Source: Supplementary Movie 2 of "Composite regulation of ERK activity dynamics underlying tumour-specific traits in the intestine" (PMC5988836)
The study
The authors use a FRET biosensor to follow activity of the kinase ERK in single intestinal epithelial cells, in living mice and in organoids grown from mouse small intestine, and test which upstream signals shape it.

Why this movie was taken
It is part of the basic description of ERK activity in organoids, for comparison with the living intestine. The organoid comes from mice expressing EKAREV-NLS, a nuclear-targeted ERK biosensor. No inhibitor is mentioned for this movie; the medium appears to be the standard one with EGF, Noggin and R-spondin 1. Colour shows the FRET/CFP ratio, an index of ERK activity, on a blue-to-red scale (by the usual convention red is high; no colour key is visible in the frames supplied). Brightness shows CFP intensity. Single panel, two-photon microscopy, each frame a maximum projection of 30 z-sections spanning 38 µm. Frames are about 1.5 min apart, for about 90 min; the clock is minutes:seconds. Scale bar 50 µm. The file opens with a text card, which is not data.

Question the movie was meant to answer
Does ERK activity in individual cells of the organoid stay steady or change over time, and how do neighbouring cells compare?

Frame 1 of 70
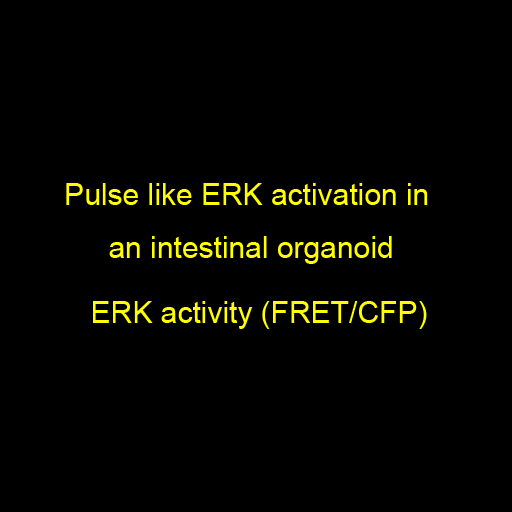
The intestinal organoid is a closed, single-layered epithelium grown from mouse small-intestinal crypts. Such organoids typically form crypt-like buds, where Lgr5+ stem cells sit among Paneth cells and feed proliferating progenitors, joined to a villus-like region of absorptive and secretory cells around a lumen. R-spondin 1 amplifies Wnt signalling, Noggin blocks BMP, and EGF activates EGFR, which drives Ras, Raf, MEK and finally ERK, a kinase that promotes proliferation and survival. Cells can also produce their own ErbB ligands, and other receptors can feed the same cascade.

EKAREV-NLS reports the balance between ERK and opposing phosphatases in each nucleus: phosphorylation of its substrate segment lets a binding domain fold onto it, raising FRET/CFP, and dephosphorylation reverses this. The sensor can therefore follow rises and falls over minutes. With EGF probably present throughout, steady activity would suggest a balanced cascade, whereas transient activation would point to feedback or intermittent local input. Comparing neighbours will show whether cells fire alone or together.

The organoid's present state cannot be read, because this frame is only a title card. Its words "pulse like ERK activation" are the authors' conclusion, still to be tested against the cells.

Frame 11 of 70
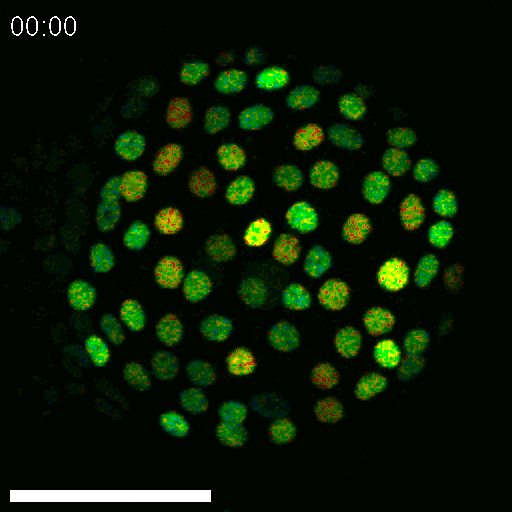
At the start of recording, the organoid's cells share one medium but do not share one level of ERK activity. Most nuclei carry an intermediate FRET/CFP ratio, while scattered cells are higher, some right beside lower neighbours, with no clear patch or gradient. Because EGF should reach them all from the same bath, the differences probably arise within cells or very locally: receptor number, feedback and phosphatase levels, cell type, or cells caught at different phases of a pulse. A single time point cannot separate stable differences from pulses.

The epithelium forms a rounded dome just under 100 µm across, its nuclei 7–8 µm wide and about 11 µm apart. No crypt-like bud is evident here, so stem, Paneth and absorptive cells cannot be assigned. Brighter nuclei contain more CFP signal, not necessarily more active ERK, and the speckle within nuclei is probably pixel noise. A very faint, even disc about 13 µm across near the middle of the dome is wider than any nucleus; it could be a rounded dividing or dying cell whose sensor has dispersed, or a body in the lumen behind the epithelium. A dim but nucleus-sized signal low in the dome is probably a cell that expresses little sensor.

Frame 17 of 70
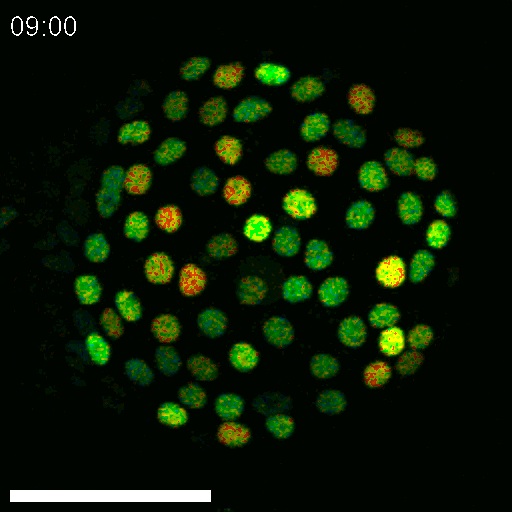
ERK activity is pulsing in individual cells, so at least part of the starting variation was cells caught at different phases. The clearest pulse is in a cell near the centre of the dome: its FRET/CFP ratio climbs from low to the highest in the field within 3 min, holds until about 4:30, then declines more slowly and is still somewhat raised at 9:00. A fast rise followed by slower decay fits a burst of Ras–Raf–MEK signalling that is then shut off by negative feedback and phosphatases, though neither is measured here.

Several cells around it pulse too, but not at the same moment. The cell just below is already high at 1:30, one step before the strong pulser, and is low again by 6:00. Above it, one cell peaks at 4:30–6:00 and the next at 6:00–7:30. These four cells thus peak one after another across the centre, as local relay by released ligand would predict, though a single row could be coincidence. Two other immediate neighbours do not join: one stays intermediate and one falls from a modestly raised level.

Elsewhere, a cell left of centre has risen by 7:30 as others fade, and some change little. Steady bath EGF alone would not explain this timing; cell-intrinsic excitability or local ligand release could.

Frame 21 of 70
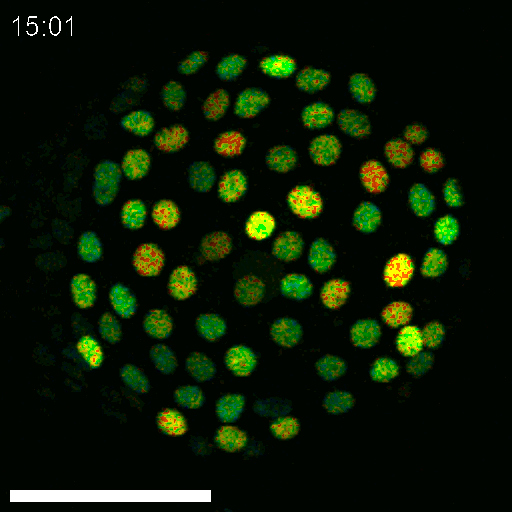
ERK pulses now begin in new cells as earlier ones end, so the high cells change while the tissue as a whole does not move together. At the upper right of the dome, three adjacent cells activate close together: the middle one rises slightly by 10:30, it and the larger one beside it are both clearly raised by 12:01, and the third reaches a high ratio last, at 15:01. Two of them had already pulsed together at about 3:00, so they refire after roughly 10 min. This fits relay, perhaps through shed ErbB ligand as described in mouse skin [PMC4337632], although cells sharing a local stimulus could respond with different delays. Two cells just below the group stay low, so any spread is selective, perhaps because those cells are refractory or less sensitive.

Farther down the right side, two cells separated by about one cell's width switch on in the same 1.5 min step, at 12:01, while the cell beside them stays low. Several cells that were high at 9:00 decline over 3–6 min, consistent with slower shut-off. One bright cell farther right stays high throughout, so not all activity is brief.

The epithelium also begins to stretch: from about 12:01 nuclei move apart in every direction, by about 5% by 15:01, probably as the lumen takes up fluid.

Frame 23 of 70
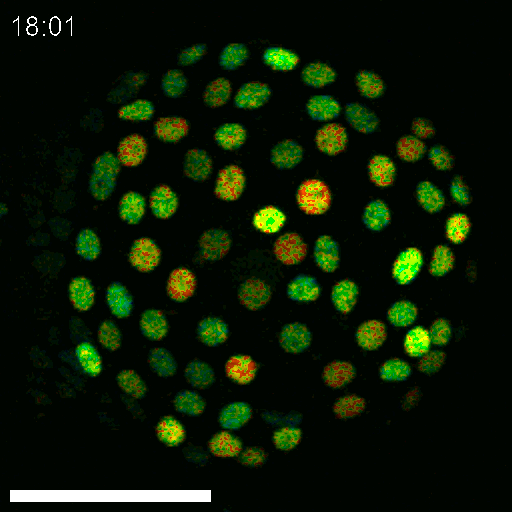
ERK pulses keep changing hands. The bright cell farther right, high since about 9:00, now shuts down: its FRET/CFP ratio falls sharply from 15:01 to 18:01, so that was a longer pulse. Stopping while the medium presumably still contains EGF fits feedback or phosphatases overtaking the cascade.

At the lower right, activity shifts between cells without a simple outward march. One cell fades from a high ratio as the cell beside it rises at 16:31; at that same step a cell farther toward the lower edge also fires, and the cell lying between those two follows only at 18:01. Relay from both sides is possible, but so are independent pulses, and a nearby cell toward the centre stays low. Near the centre, two adjacent cells are both high by 16:31, the larger having started earlier, and stay raised, while the cell below and to their right remains low.

The whole epithelium is stretching. Nuclei spread by another 5% or so, up to 7% near the centre, making about 11% since 12:01, equally in both directions, and nuclei look slightly larger, as flattening cells would. Rapid luminal swelling is the likeliest cause: intestinal organoids swell when the epithelium secretes fluid into the lumen [PMC10937908]. ERK does not rise across the tissue in step with this stretch.

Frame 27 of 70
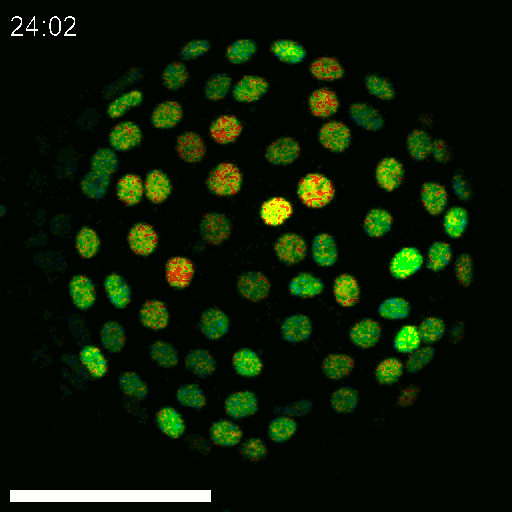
Some cells can fire again within minutes, so feedback silences ERK only briefly. A cell left of centre, high at 18:01, dips by 19:31–21:01, then climbs to one of the highest FRET/CFP ratios by 24:02. A recovered cascade or a new pulse of ligand could restart it, though incomplete shut-off with a rebound is also possible.

Pulse shape varies too. A cell above centre climbs gradually over the whole 6 min, while a flattened cell at the upper left rises by 19:31 and is falling by 21:01. Of the two neighbours near the centre, the larger stays high throughout, which may reflect stronger local input or weaker feedback, while the other sags slowly.

Local sequences recur: near the top right, raised cells fade as two cells beside them, toward the rim, activate between 21:01 and 24:02. At the lower right, the pair active at 18:01 subsides while a cell next to it rises only weakly. Such handovers fit relay but do not prove it.

The stretch stops at about 12% by 19:31 and is held, so the swelling was a single bout lasting about 7 min rather than steady inflation. The faint, broad disc near the middle of the dome is gone by 19:31 and leaves no pair of daughter nuclei, which argues against a completed division and for a rounded or shed cell, or a luminal body, moving out of the imaged volume as the lumen swelled.

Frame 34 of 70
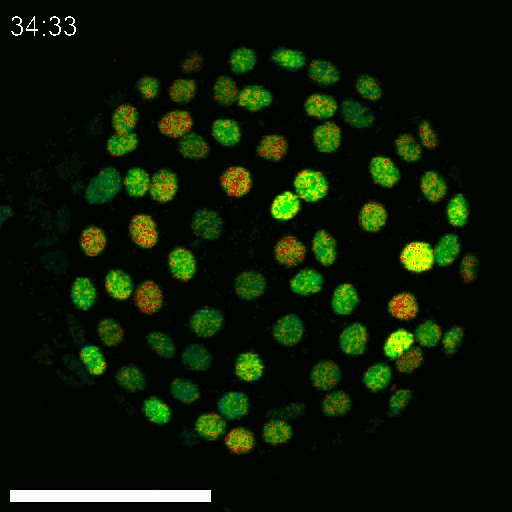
ERK activation spreads from inside the dome toward its upper-left rim, in the clearest local advance so far. A cell there is already high at 24:02 and begins to fade after 28:32; the cell beside it rises by 27:02, three cells nearer the rim rise within the 28:32 step or just after, and two at the rim by 30:02–31:32. That covers about 27 µm in roughly 5 min. In mouse skin, ERK activation spreads radially at about 1.5 µm/min in a manner dependent on EGF receptors and their ligands [PMC4337632], so the same kind of relay is plausible here, though faster. One cell amid the group stays low.

Near the centre, the larger cell, raised since about 15:01, peaks at 28:32 and fades by 34:33. Its brighter-expressing neighbour subsides with it, but that cell had risen only gradually from an already moderate level, so the pair did not switch on together. By contrast, a cell left of centre has stayed moderately raised since about 13:31.

Right of centre, one cell switches on between 27:02 and 30:02 and is subsiding by 34:33, as several cells along the right side activate. Two jump at 33:03, the bright ones beside them more gradually; an intervening cell fades instead. The bright upper cell had shut off by 18:01, making this a second pulse after about 15 min.

The refiring cell left of centre has also subsided, while its lower neighbour rises from about 31:32.

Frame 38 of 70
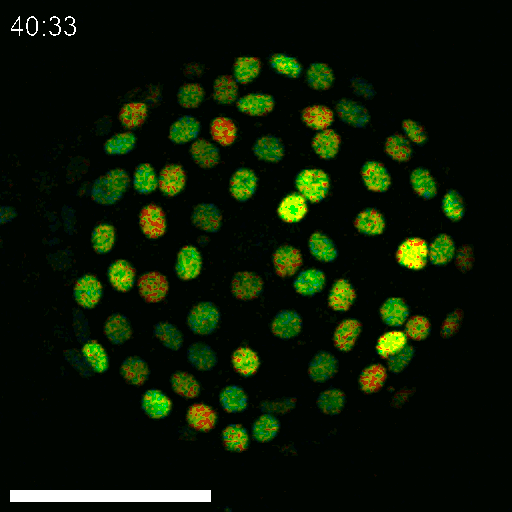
ERK activation moves from cell to cell on the lower right, in an ordered sequence. As the cell that was high there at 34:33 declines, its neighbour toward the centre activates by 37:33, then two cells on either side of that neighbour rise by 39:03. Steps of 1.5–3 min fit relay by locally released ErbB ligand, though ligand is not visible and delayed responses to a shared input remain possible. Cells farther toward the centre stay low, so the spread stops or they cannot respond.

Just above, the brightly expressing cell peaks at 37:33–39:03 and is falling by 40:33, while two cells near it also crest and fade.

Not every pulse has an active neighbour: near the bottom, a cell amid low ones switches on at 36:03, nearly to its full height within one 1.5 min step, then declines gradually, which favours an intrinsic trigger. Near the top, one cell's brief pulse is fading as the cell below it reaches a high ratio.

Pulses are also more numerous than usual for a few minutes. Among cells that stay in view throughout, about two in five are high at 39:03, against about one in ten at 34:33 and again by 42:03, a mild crest that hints at some shared input.

The stretched epithelium has started to draw in: nuclei move closer by about 4%, in both directions.

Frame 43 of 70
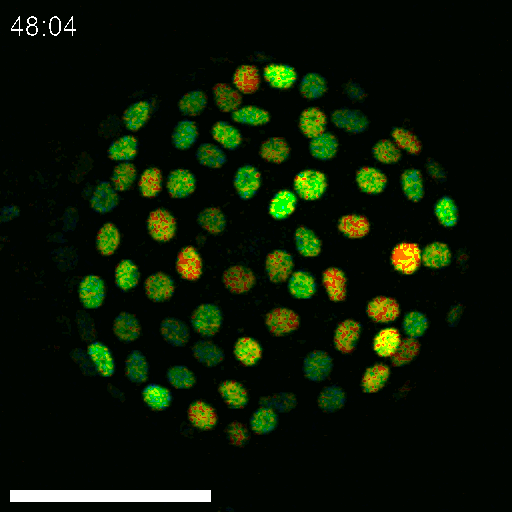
ERK activity returns to the right side of the dome, showing that this neighbourhood can fire repeatedly. A cell that was low at 40:33 rises first, by 43:34–45:04, and stays high; the same cell was among the first to jump when this side fired near 33 min. The two brightly expressing cells flanking it climb from 45:04, while two cells nearer the centre dip, turn up at 46:34 and are clearly active by 48:04. The upper bright cell last peaked about 10 min earlier, so its feedback block has evidently lifted. A cell still farther inward, previously low, also activates, so the earlier limit on spread was not fixed.

This order fits local relay, although shared input with cell-specific delays remains possible. One adjacent cell, active at 40:33, instead shuts off by 45:04 and stays low, perhaps refractory.

On the left, one cell pulses briefly around 42:03–43:34; its neighbour toward the centre fires at 45:04–46:34, as a raised cell between them begins to subside. Near the top, a high cell decays over about 4 min, again slower than most onsets.

The epithelium keeps drawing in, by another 4–5%, so the earlier stretch is now almost undone. A slow loss of luminal fluid would do this, as would contraction of the epithelium.

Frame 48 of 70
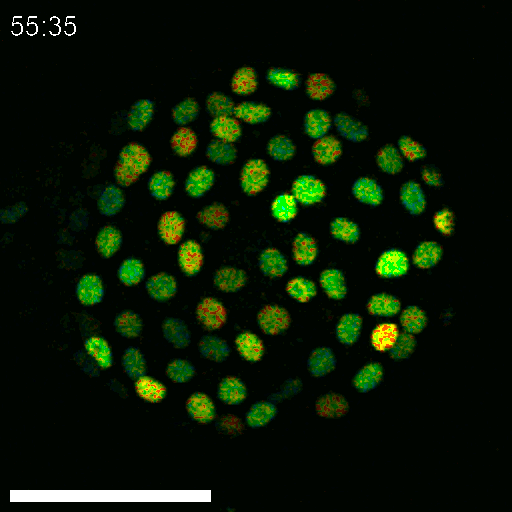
The right-side group shuts its ERK pulse down nearly together, and one of its members soon fires again alone. The upper brightly expressing cell drops from a high FRET/CFP ratio at 48:04 to intermediate by 52:34, and the cell between the two bright ones and those nearer the centre are clearly lower by 54:05. The lower bright cell shuts off first, by 49:34, then jumps to a high ratio within one 1.5 min step at 54:05. Its block therefore lasted no more than about 5 min. Its firing beside fading neighbours favours an intrinsic trigger, although a small adjacent cell had risen modestly by 52:34 and could have supplied ligand.

New pulses are few and scattered: a right-rim cell rises from 52:34, cells at the top and lower right by 54:05, and one left of centre by 55:35. A lower-left cell climbs gradually over about 4 min, so onset is not always abrupt. At the upper left, one cell activates at 49:34, peaks at 51:04 and fades. Such wide separation suggests many independent initiation sites rather than one travelling wave. The tissue is quieter than before, with the share of high cells at its lowest so far at 52:34.

Nuclei draw together by another 3–4% and are now slightly closer than at the start.

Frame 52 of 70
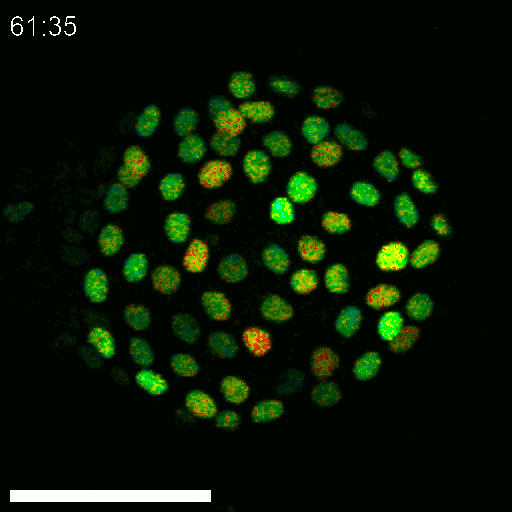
The cell that fired alone on the right now looks like a possible starting point for another local round of ERK activation. This lower brightly expressing cell, which peaked at 54:05, falls to a low FRET/CFP ratio by about 60:05, while the cell just above it rises by 58:35 and the upper bright cell, only modestly, by 60:05–61:35. A small cell touching its other side also activates by 60:05. Feedback in this group has therefore lifted within minutes, and the 1.5–3 min steps fit ligand relay, although staggered recovery of independent cells could look similar. In the two rounds near 33 and 45 min the cell above had risen before this one, so the group has no fixed leader.

Similar handovers occur elsewhere. At the upper left, lower left and lower right, one cell fades as a nearby cell rises. Below centre, two raised cells subside and the cell between and below them jumps to a very high ratio at 60:05, but its lower-left neighbour stays low. With so many cells pulsing, many of these pairs should arise by chance, so they are weak evidence for coupling on their own.

The cell left of centre that had been moderately raised for some 40 min finally falls. Nuclei draw together by another 3–4%.

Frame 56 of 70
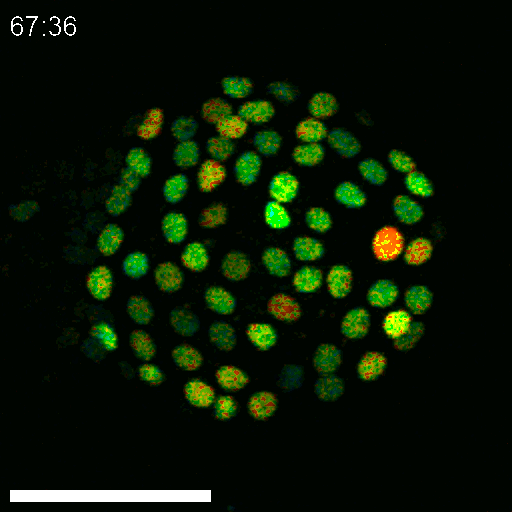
Two brightly expressing cells on the right show that pulses differ in size as well as timing. The upper one holds a raised FRET/CFP ratio through 64:35, then climbs by 67:36 to one of the highest in the field. Its outer neighbour rises at 66:06, while the cell below it shuts off. A second input may have arrived before the first response ended. The lower bright cell turns up again at 67:36, about 13 min after its last peak, so this time the upper cell leads.

Handovers recur: at the upper left one cell fades as the next activates, and at the lower right a pulse appears from 63:05 beside two fading cells. Below centre, however, the strong pulser of 60:05 has largely decayed before its upper-right neighbour fires in one step at 67:36. That lag makes simple rapid relay less convincing; slow recovery or an independent trigger could explain it.

Nuclei draw together by a further 3%, continuing the shrinkage under way since about 34 min, perhaps through luminal fluid loss or epithelial contraction.

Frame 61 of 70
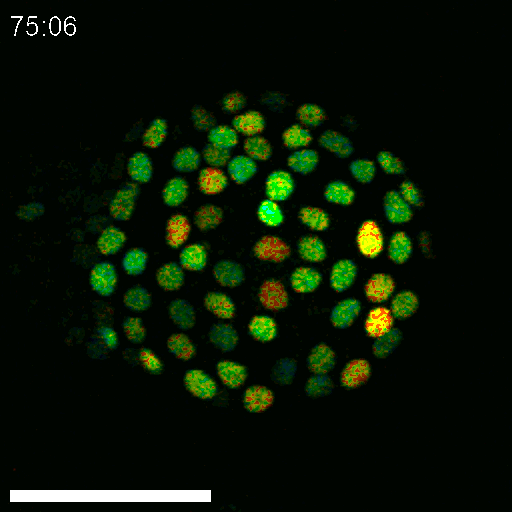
ERK activation appears in a cluster of cells below centre, and several of them now hold it. The cell that switched on at 67:36 stays raised, and its lower-left neighbour jumps to a very high FRET/CFP ratio at 69:06; the cells above and to its upper right are clearly active by 70:36. This outward order fits release of ligand from the first cell. The lower-left cell, apparently the 60:05 pulser, has thus refired after about 9 min and largely decays by 75:06.

On the right, the lower bright cell reaches a very high ratio at 69:06 and stays there, instead of ending its pulse within minutes as it did near 55:35. The cell above it turns on between 72:06 and 73:36, and the upper bright cell rises again at 75:06 from a partly decayed pulse. The previous round, about 14 min earlier, ran in this order too, as expected if released ligand links these cells, but the upper cell also fired first, at 66:06–67:36, and other rounds had other leaders, so similar recovery times could explain it as well.

Nuclei draw together by another 5%, in both directions, favouring real shrinkage or contraction over a simple tilt of the dome.

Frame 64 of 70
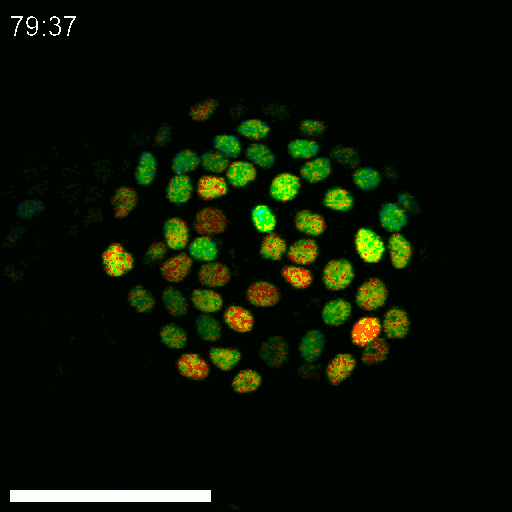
ERK activation spreads through another small group near the centre, and activity is now rising across the tissue. Beside a cell there that is still active, the two cells to its right have risen by 76:37, and the one below them follows at 78:07 while the uppermost begins to subside. These 1.5 min steps fit relay by released ligand, though shared input with unequal delays could do the same. By 79:37 about a third of the cells followed through the movie are high, against a fifth at 75:06, with new activity at the left rim and bottom as well.

Below centre, the cell that fired at 60:05 and 69:06 climbs again at 76:37 and is very high by 78:07. Three pulses about 9 min apart suggest that a cell's own feedback and recovery time can set a rhythm, whatever triggers each pulse. On the right, the upper bright cell shuts down over 3–4 min while the lower one, high since 69:06, climbs further to an exceptionally high FRET/CFP ratio, and the dim cell touching it then turns on.

The organoid draws in faster, nuclei closing by about 5% in 4.5 min, most on the left and least at the top, and some left-rim cells leave view. Luminal fluid loss or uneven contraction could explain this, perhaps with some tilting.

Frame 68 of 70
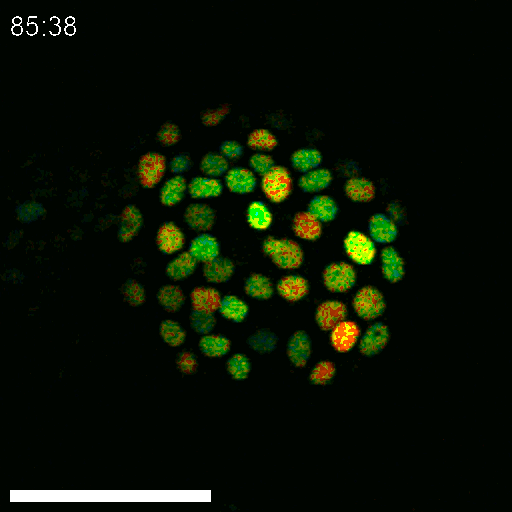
ERK activity crests across the whole organoid, the strongest collective rise of the movie. At 81:07–82:37 nearly half of the cells followed throughout are high, about twice the usual share, and cells on all sides contribute; by 85:38 the level is falling. Many cells sharing an input, or relay quickened by crowding, could do this. It comes during the fastest shrinkage, so squeezing might raise ERK or ERK might promote contraction, but activity falls again while the dome goes on shrinking, so crowding alone does not hold ERK up.

Within the crest, cells still keep their own timing. The lower bright cell on the right holds a very high FRET/CFP ratio, as it has since 69:06, unlike its pulse near 55:35, which was over in about 5 min; perhaps ligand input lasts longer or feedback is weaker. Its inward neighbour activates by 81:07. The upper bright cell refires to a peak at 82:37 and falls by 85:38.

Above centre, one cell jumps to a very high ratio within one step at 81:07 and is decaying by 85:38. A cell to its lower right rises from 82:37, but a closer cell stays low, so any relay is selective. Below centre, the repeated pulser shuts off by 84:07 as its left neighbour later rises, and a cell active since 67:36 switches off too.

Nuclei close in by another 4%.

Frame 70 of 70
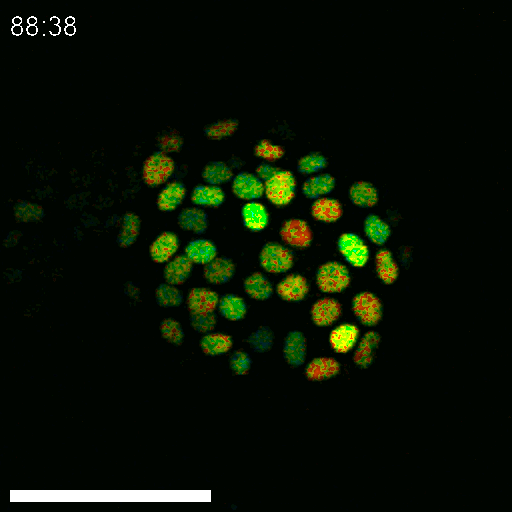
The collective ERK crest has passed and the longest strong pulse is ending, so the organoid finishes as it began, with cells at different phases. The lower bright cell on the right declines gradually by 88:38, after a stay at very high FRET/CFP ratio of roughly 18 min; feedback or phosphatases were evidently delayed, not absent. The upper bright cell falls further as its rim-side neighbour turns on at 88:38. The strong pulser above centre keeps decaying after its one-step onset. To its right, a previously low cell turns up slightly at 87:08 and clearly by 88:38, beside an already active cell. Both onsets would fit local relay or independent firing.

Across the movie, most cells pulse for minutes and many refire every 10–15 min or so, while a few stay low and a few stay high for tens of minutes. Neighbours within a cell's reach have slightly more similar activity than distant cells, yet followed over all cells their pulses follow one another no more often than chance would give. Probably intrinsic feedback shapes and times most pulses; released ErbB ligand may bias some, as in the clearest local spreads, but neither is measured here.

The dome draws in by another 2–3% and some rim nuclei leave view, ending with nuclei about 30% closer than at full stretch.

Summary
The organoid's epithelium contains many cells that switch ERK on briefly and at different times, although they presumably share one EGF-containing medium. EKAREV-NLS reports each nucleus's balance between ERK and phosphatases. At 0:00 levels already differed between cells. By 9:00 a central cell had nearly completed a pulse, rising within 3 min and falling more slowly. Followed individually, about 60 of 69 cells pulsed at least once, most for 3–6 min, commonly refiring after 8–25 min (median 13–14). A few stayed low throughout, and a few stayed high far longer: one left of centre was moderately raised for about 40 min from 13:31, and one on the right very high from 69:06 to about 87 min. Activity crested across the tissue at 81:07–82:37, when nearly half the cells were high, then fell.

EGF receptor signalling through Ras, Raf and MEK, ended by feedback and phosphatases, would explain such pulses; locally released ErbB ligand could link some neighbours. Both are inferences. Meanwhile the epithelium stretched by about 12% between 12 and 19 min, held, then drew in steadily from about 34 min, fastest after 75 min.

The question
ERK activity changes over time in most cells, and neighbours are often at different levels. The movie answers this clearly for this organoid. Frames 11–17 show a pulse beside cells that fire at other moments or not at all; frames 29–32, 38 and 57–61 show neighbours activating in order, and frames 64–67 show many raised at once. Not every cell pulses visibly within 90 min.

The movie answers only partly whether neighbours influence one another. Neighbours' levels are slightly more alike than those of distant cells, but over all cells one pulse does not predict a neighbour's next pulse better than chance. Some local sequences look convincing; most could be coincidence. The same paper's movies of living crypts and of an EGF-starved organoid show plainer spread between neighbours, so coupling here is weak or hidden by frequent independent pulses. One organoid cannot show how general this is, and no inhibitor was used.

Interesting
First, the organoid changes size quickly. Nuclei spread by about 12% in 7 min, then close to about 30% below that maximum by 88:38, as the visible dome goes from roughly 100 to below 70 µm. Spacing changes in both directions and near the centre, so tilt or sinking alone cannot explain it, though they may remove rim nuclei from view. Luminal fluid entry and loss, or contraction, are likely. A luminal dye with a membrane marker, CFTR block and myosin block would separate them.

Second, the largest collective ERK rise coincides with the fastest shrinkage, whereas the early stretch brought no such rise. ERK fell again while shrinkage continued. This is one coincidence, so cause is open; imposing pressure changes, or blocking MEK and watching size, would test it.

Third, one cell below centre fires near 60:05, 69:06 and 78:07, while a right-side cell pulses for 4–5 min and later stays on for about 18. Feedback may set recovery while input sets duration. The right-side group fires repeatedly, but different cells lead in different rounds, so no single cell is a fixed ligand source. Blocking ligand shedding, or activating ERK optogenetically in one cell, would test for relay.

